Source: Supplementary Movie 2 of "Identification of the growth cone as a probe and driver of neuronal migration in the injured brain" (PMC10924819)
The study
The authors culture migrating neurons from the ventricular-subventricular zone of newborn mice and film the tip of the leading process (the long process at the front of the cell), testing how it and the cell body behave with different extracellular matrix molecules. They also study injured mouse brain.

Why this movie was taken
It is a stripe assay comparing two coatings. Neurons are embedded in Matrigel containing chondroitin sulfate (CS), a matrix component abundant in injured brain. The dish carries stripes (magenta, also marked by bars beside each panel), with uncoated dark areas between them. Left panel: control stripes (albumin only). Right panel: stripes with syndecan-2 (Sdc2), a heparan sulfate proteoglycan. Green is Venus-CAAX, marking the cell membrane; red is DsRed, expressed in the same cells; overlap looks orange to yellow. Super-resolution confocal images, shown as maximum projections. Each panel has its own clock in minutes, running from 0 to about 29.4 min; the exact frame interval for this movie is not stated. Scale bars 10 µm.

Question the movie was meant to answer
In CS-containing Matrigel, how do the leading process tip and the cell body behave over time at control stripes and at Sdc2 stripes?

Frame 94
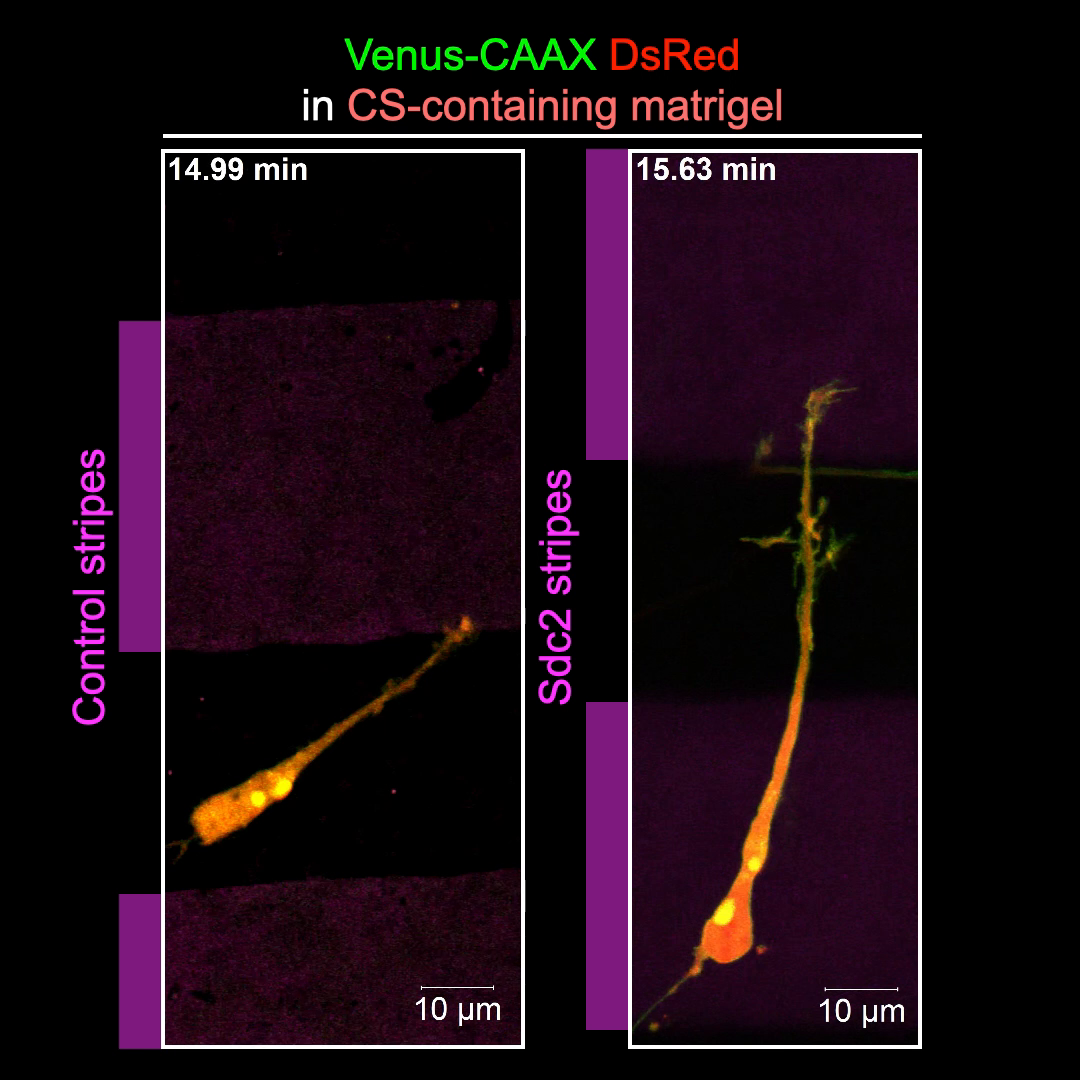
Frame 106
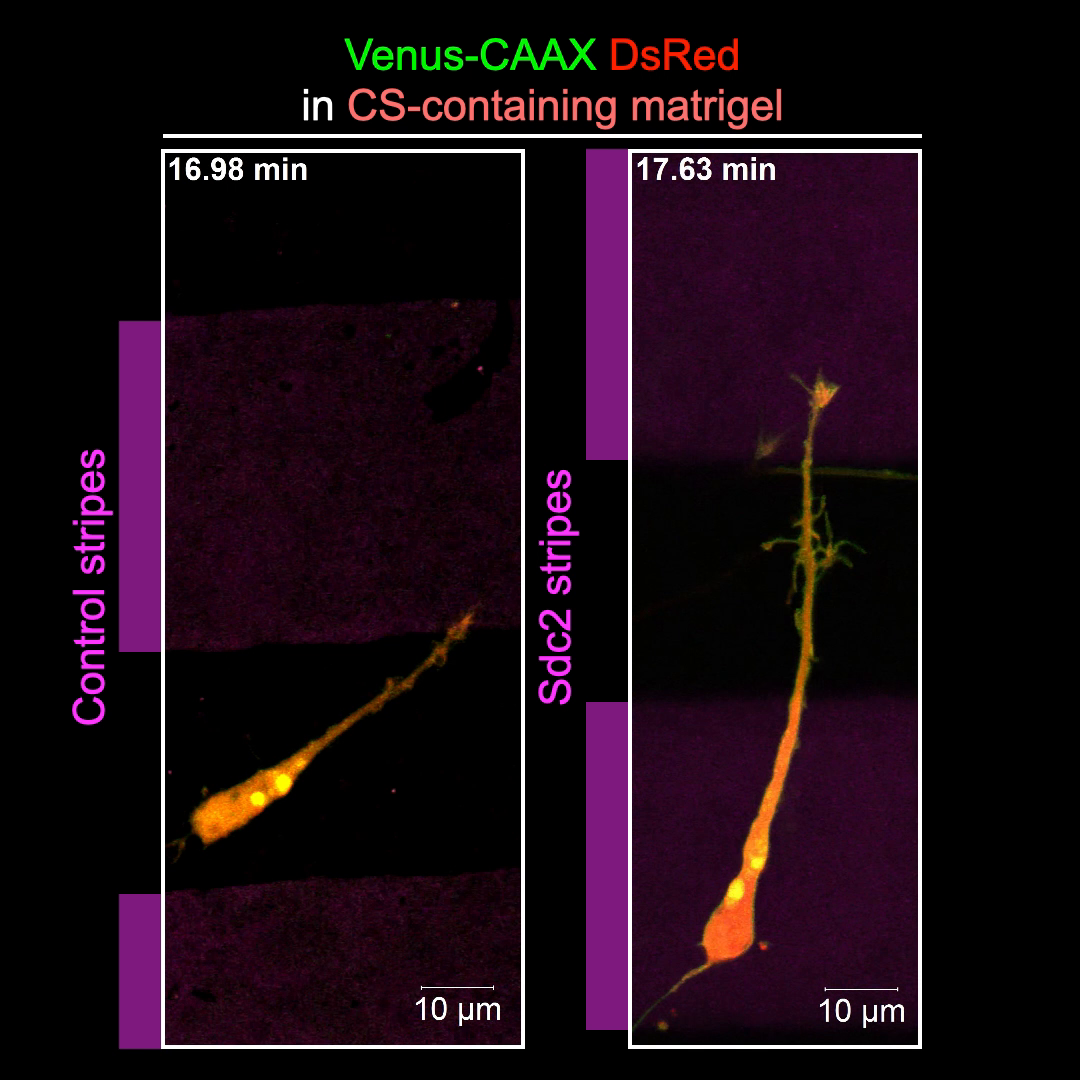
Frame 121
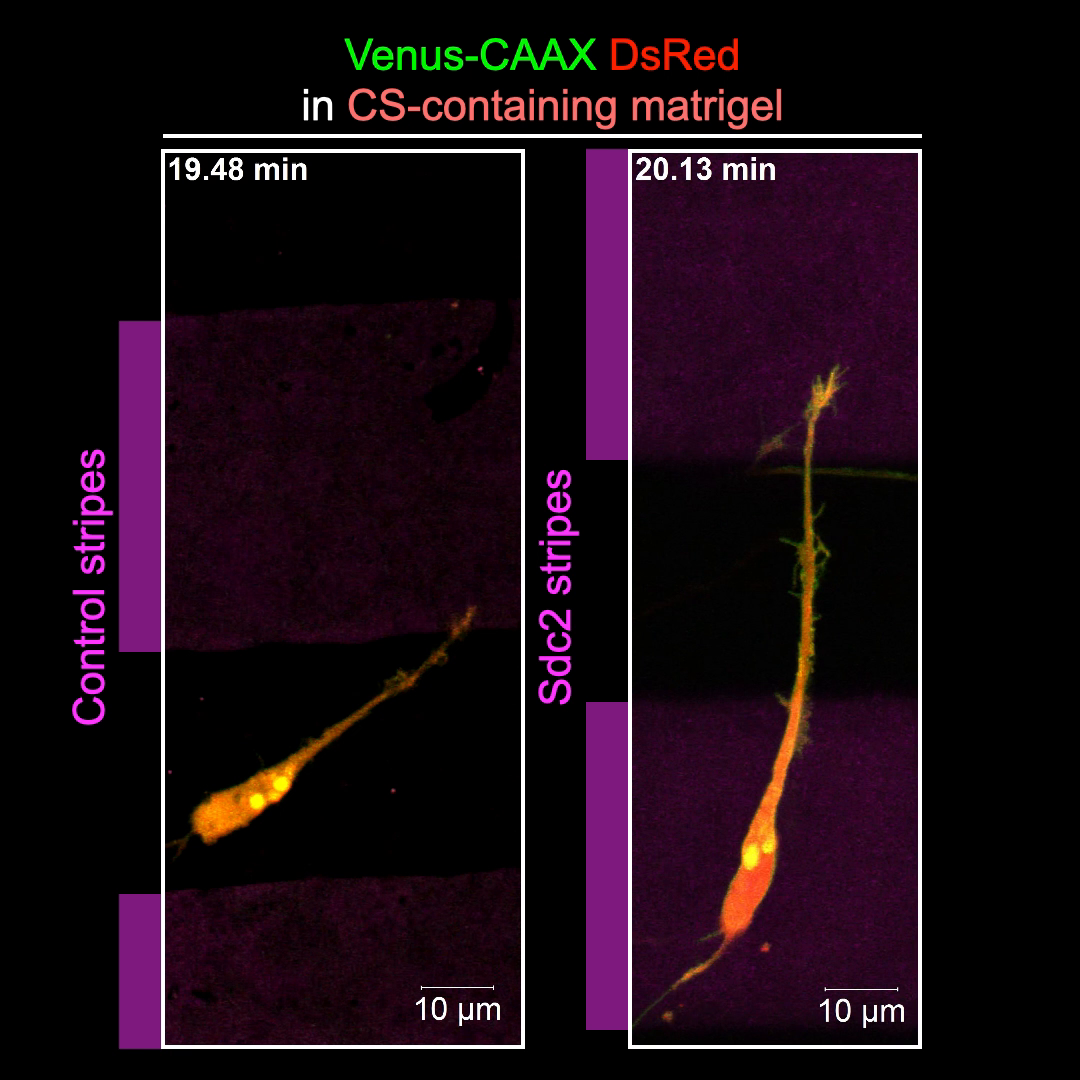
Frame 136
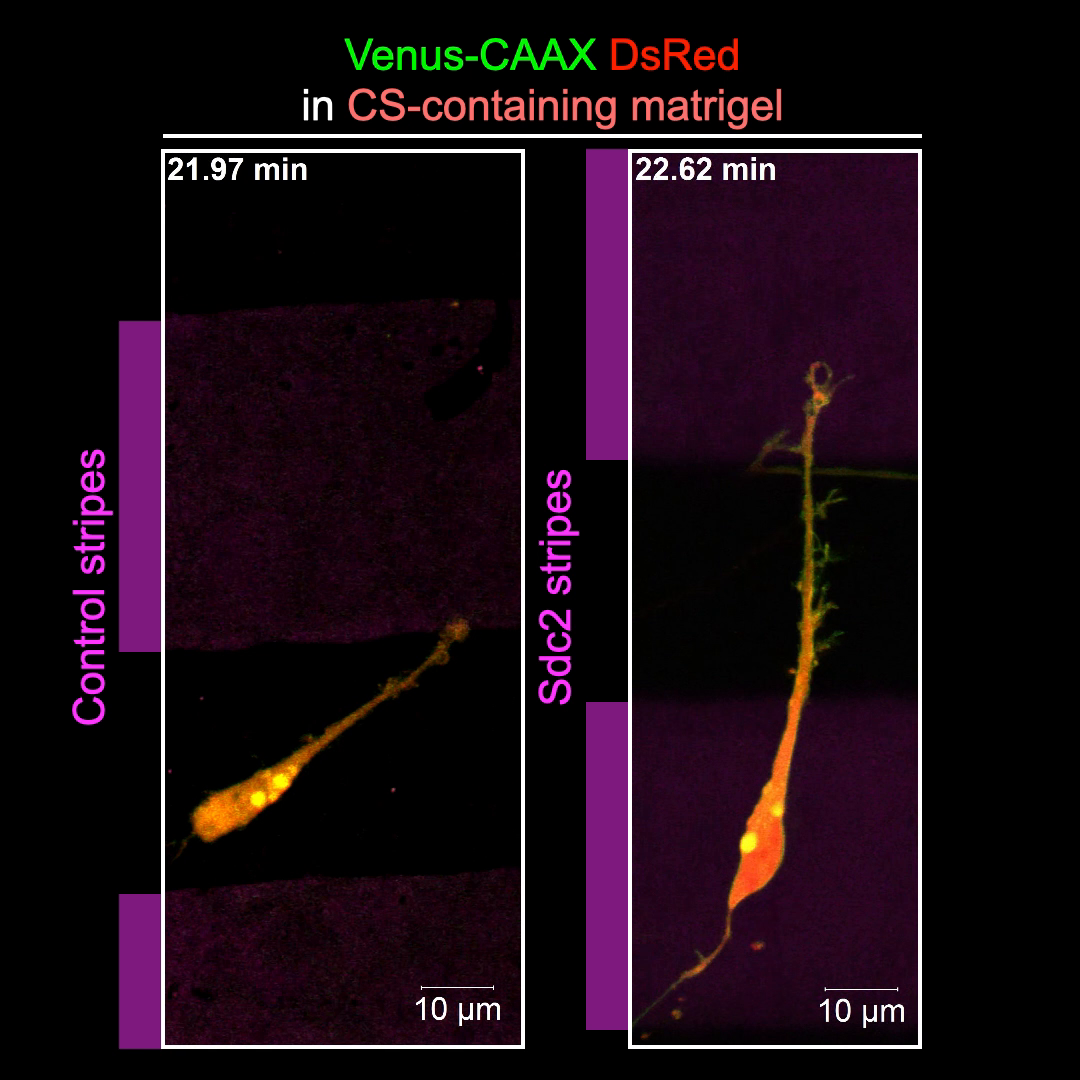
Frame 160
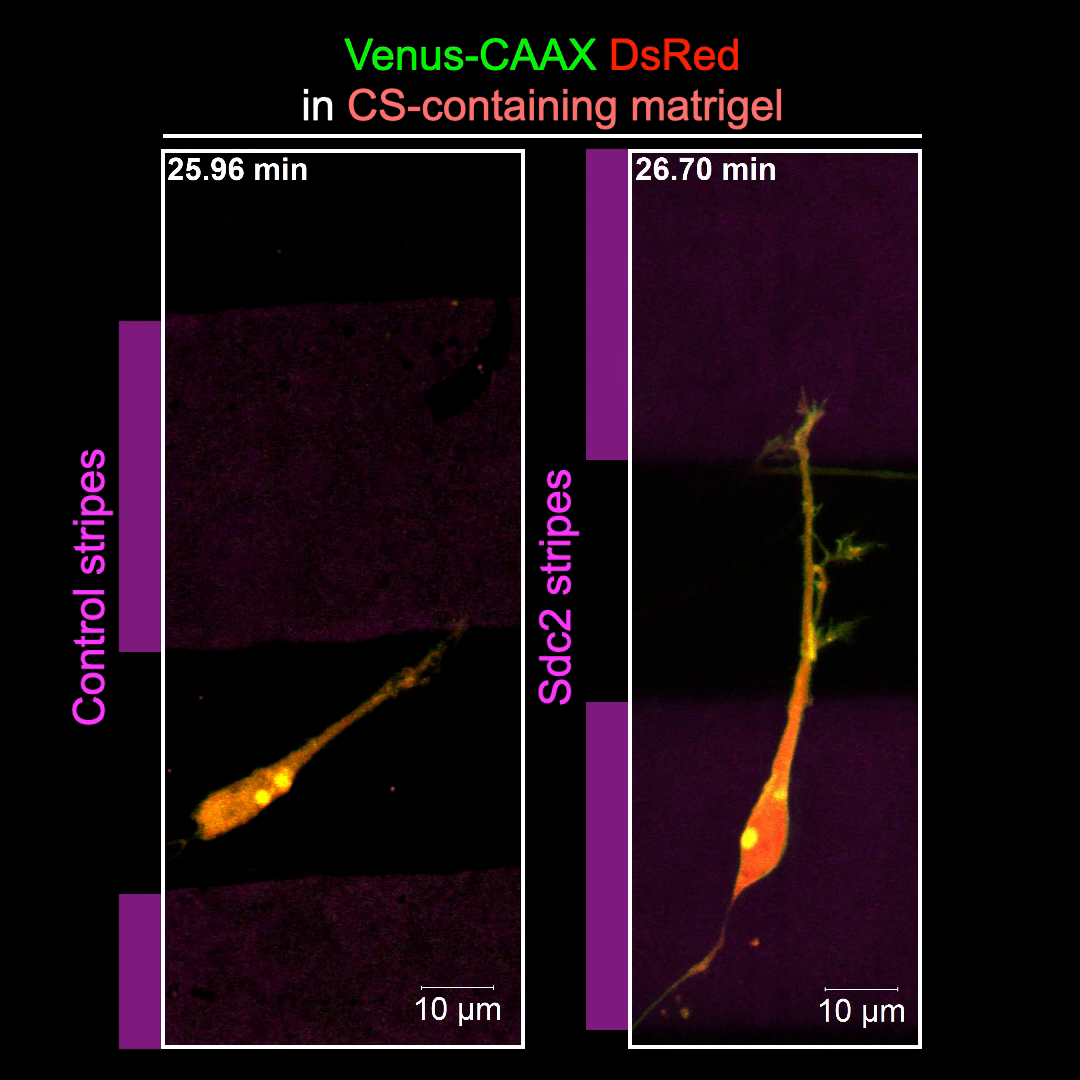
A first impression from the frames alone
Two membrane bodies enter the neck one after the other, converge, then the DsRed-rich bulk overtakes the rear one. Seen: the rear body bulges from the soma flank until about 15 min, then runs into the neck while the soma rear hardly moves. It nearly reaches the front body by 20.13 min. During the somal surge the DsRed-rich bulk slides past it, it stalls on the flank, and the front body moves on, so spacing widens again. Known: in other migrating neurons the Golgi and centrosome enter a swelling before the nucleus follows. Inference: two membrane compartments are moved independently, and the rear one is passed by the probable nucleus instead of staying ahead of it. A simple 'organelle leads, nucleus follows' order does not predict that. The control neuron also has bright bodies but they do not run forward, so the run may mark commitment to a step.

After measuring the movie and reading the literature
A bright organelle runs forward before the nucleus
In one crawling young neuron, a large bright internal body slid along the side of the cell body towards the front before the cell body followed, and then the cell body drew level with it again.

What cannot be tested comes first: there is no nuclear or organelle marker and no depth, and one Sdc2 neuron and one control are shown. Identity and mechanism are therefore open. A control also overturned part of my first draft.

The observation itself holds. In 1 of 1 Sdc2 neuron a large Venus-bright body sits on the soma flank for about 15 min and then moves into the neck of the leading process. Between 14.63 and 17.63 min it advances 6.4 um while the soma rear moves 0.2 um net. Its distance from the soma rear rises from 3.0 to 10.7 um, then falls to 5.3 um as the soma surges. It closes on the front body from 11.3 to 2.2 um, then the gap reopens to 7.6 um. The low-Venus bulk, probably the nucleus, draws level but its centre passes by no more than 1 um, and the body is ahead again at the end. A second run begins at 26.7 min with 0.6 um of somal advance.

I first reported that the nucleus recoiled and rounded as the body entered the neck. This does not survive. The cell outline shows no such recoil. Pasting the body into earlier frames reproduces much of the apparent effect, and with the body excluded low-Venus signal still fills the neck to about 7-8 um. At most about 2 um of tip withdrawal remains. The better picture is a body sliding along the side of the bulk to its front.

Generality is weak. The full sequence appears in 0 of 3 other movies opened. One Movie 3 neuron carries many bodies that end behind the soma after it passes, but it was in Photostatin medium under 514 nm light. The Movie 1 neuron shows no overtaking. The control's bodies barely move, but neither does its soma.

The interpretation is partly supported: body and bulk move separately. That the run marks commitment is untested. Ring-like bodies in Movie 1 and their number in Movie 3 favour an endolysosomal compartment over Golgi or centrosome, by analogy only.

The paper does not discuss this in what I read. Fig. 2c skips the 14-23 min episode; Figs 1 and 3 and Supplementary Fig. 3 concern growth cones, molecules and speed. In interneurons, Golgi and centrosome run first and can lie at the nuclear rear or move around the nucleus (PMC4522564; PMC7080992). What remains new is an unidentified body doing this in one V-SVZ neuron: a new case of a known kind, of modest interest.

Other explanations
(a) The rear body is Golgi/centrosome making its classical forward run, then reached by the nucleus (0.25). For: it runs before the soma, as reported elsewhere. Against: compact, round, saturated; a separate front body and a diffuse Venus-rich patch in the neck look more like Golgi/ER (inference).
(b) Soma or nucleus rolls and carries the body round (0.2 for a major share). For: depth is hidden and perinuclear organelles move around the nucleus. Against: about 8 um change relative to the soma rear, close to a whole soma length. Not excluded.
(c) Bulk 'nose' is DsRed-rich cytoplasm, not nucleus (0.25). Would remove the claim that the nucleus passes the body, but not the run.
(d) Run marks commitment to a step, or an Sdc2 effect (0.1). Untestable with 1 Sdc2 and 1 nearly static control cell; the second run shows 0.6 um somal advance in the time left, so no step is seen to follow it, though the movie ends.
(e) Nuclear recoil/steric exchange (0.15): largely explained by the bright body masking the segmentation.
(f) Drift or repeated frames (<0.03): static debris does not follow.

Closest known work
Nearest opened: PMC4522564 (keyword passages). Cortical interneurons: centrosome/Golgi move forward first and the nucleus follows; on N-cadherin about 30% have the centrosome or Golgi at the nuclear rear; without N-cadherin the centrosome travels between nuclear front and rear, and nuclei also move backward. Same: organelle runs first, order not fixed. Differs: identified organelles, other neurons and substrates.
PMC7080992 (review, keyword passages): organelle-first model, and cites Umeshima 2007 and Wu 2018 for centrosome moving dynamically around the nucleus; those originals not opened.
PMC4289176 (opened; only references returned, so abstract opening used): Golgi positioning before nucleokinesis needs myosin II and F-actin.
PMC11310688 (abstract only): Nesprin-2 coordinates kinesin-1 and dynein on the nucleus.
Left as new: only that an unidentified large Venus/DsRed body does this in one V-SVZ neuron. Search was limited.

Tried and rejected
Nuclear recoil, rounding and steric exchange: rejected as mainly a masking artefact. Red-channel nuclear segmentation: saturates. First pasting control and its band profile: invalid mask, replaced by a check. Front-body point at 1.00 min (12.6 um): mis-pick. Commitment marker and Sdc2 effect: untestable. 'Left behind': rejected, the body ends ahead. DsRed-in-lysosome search: nothing useful. Body identity by DsRed signal: not usable because of saturation.

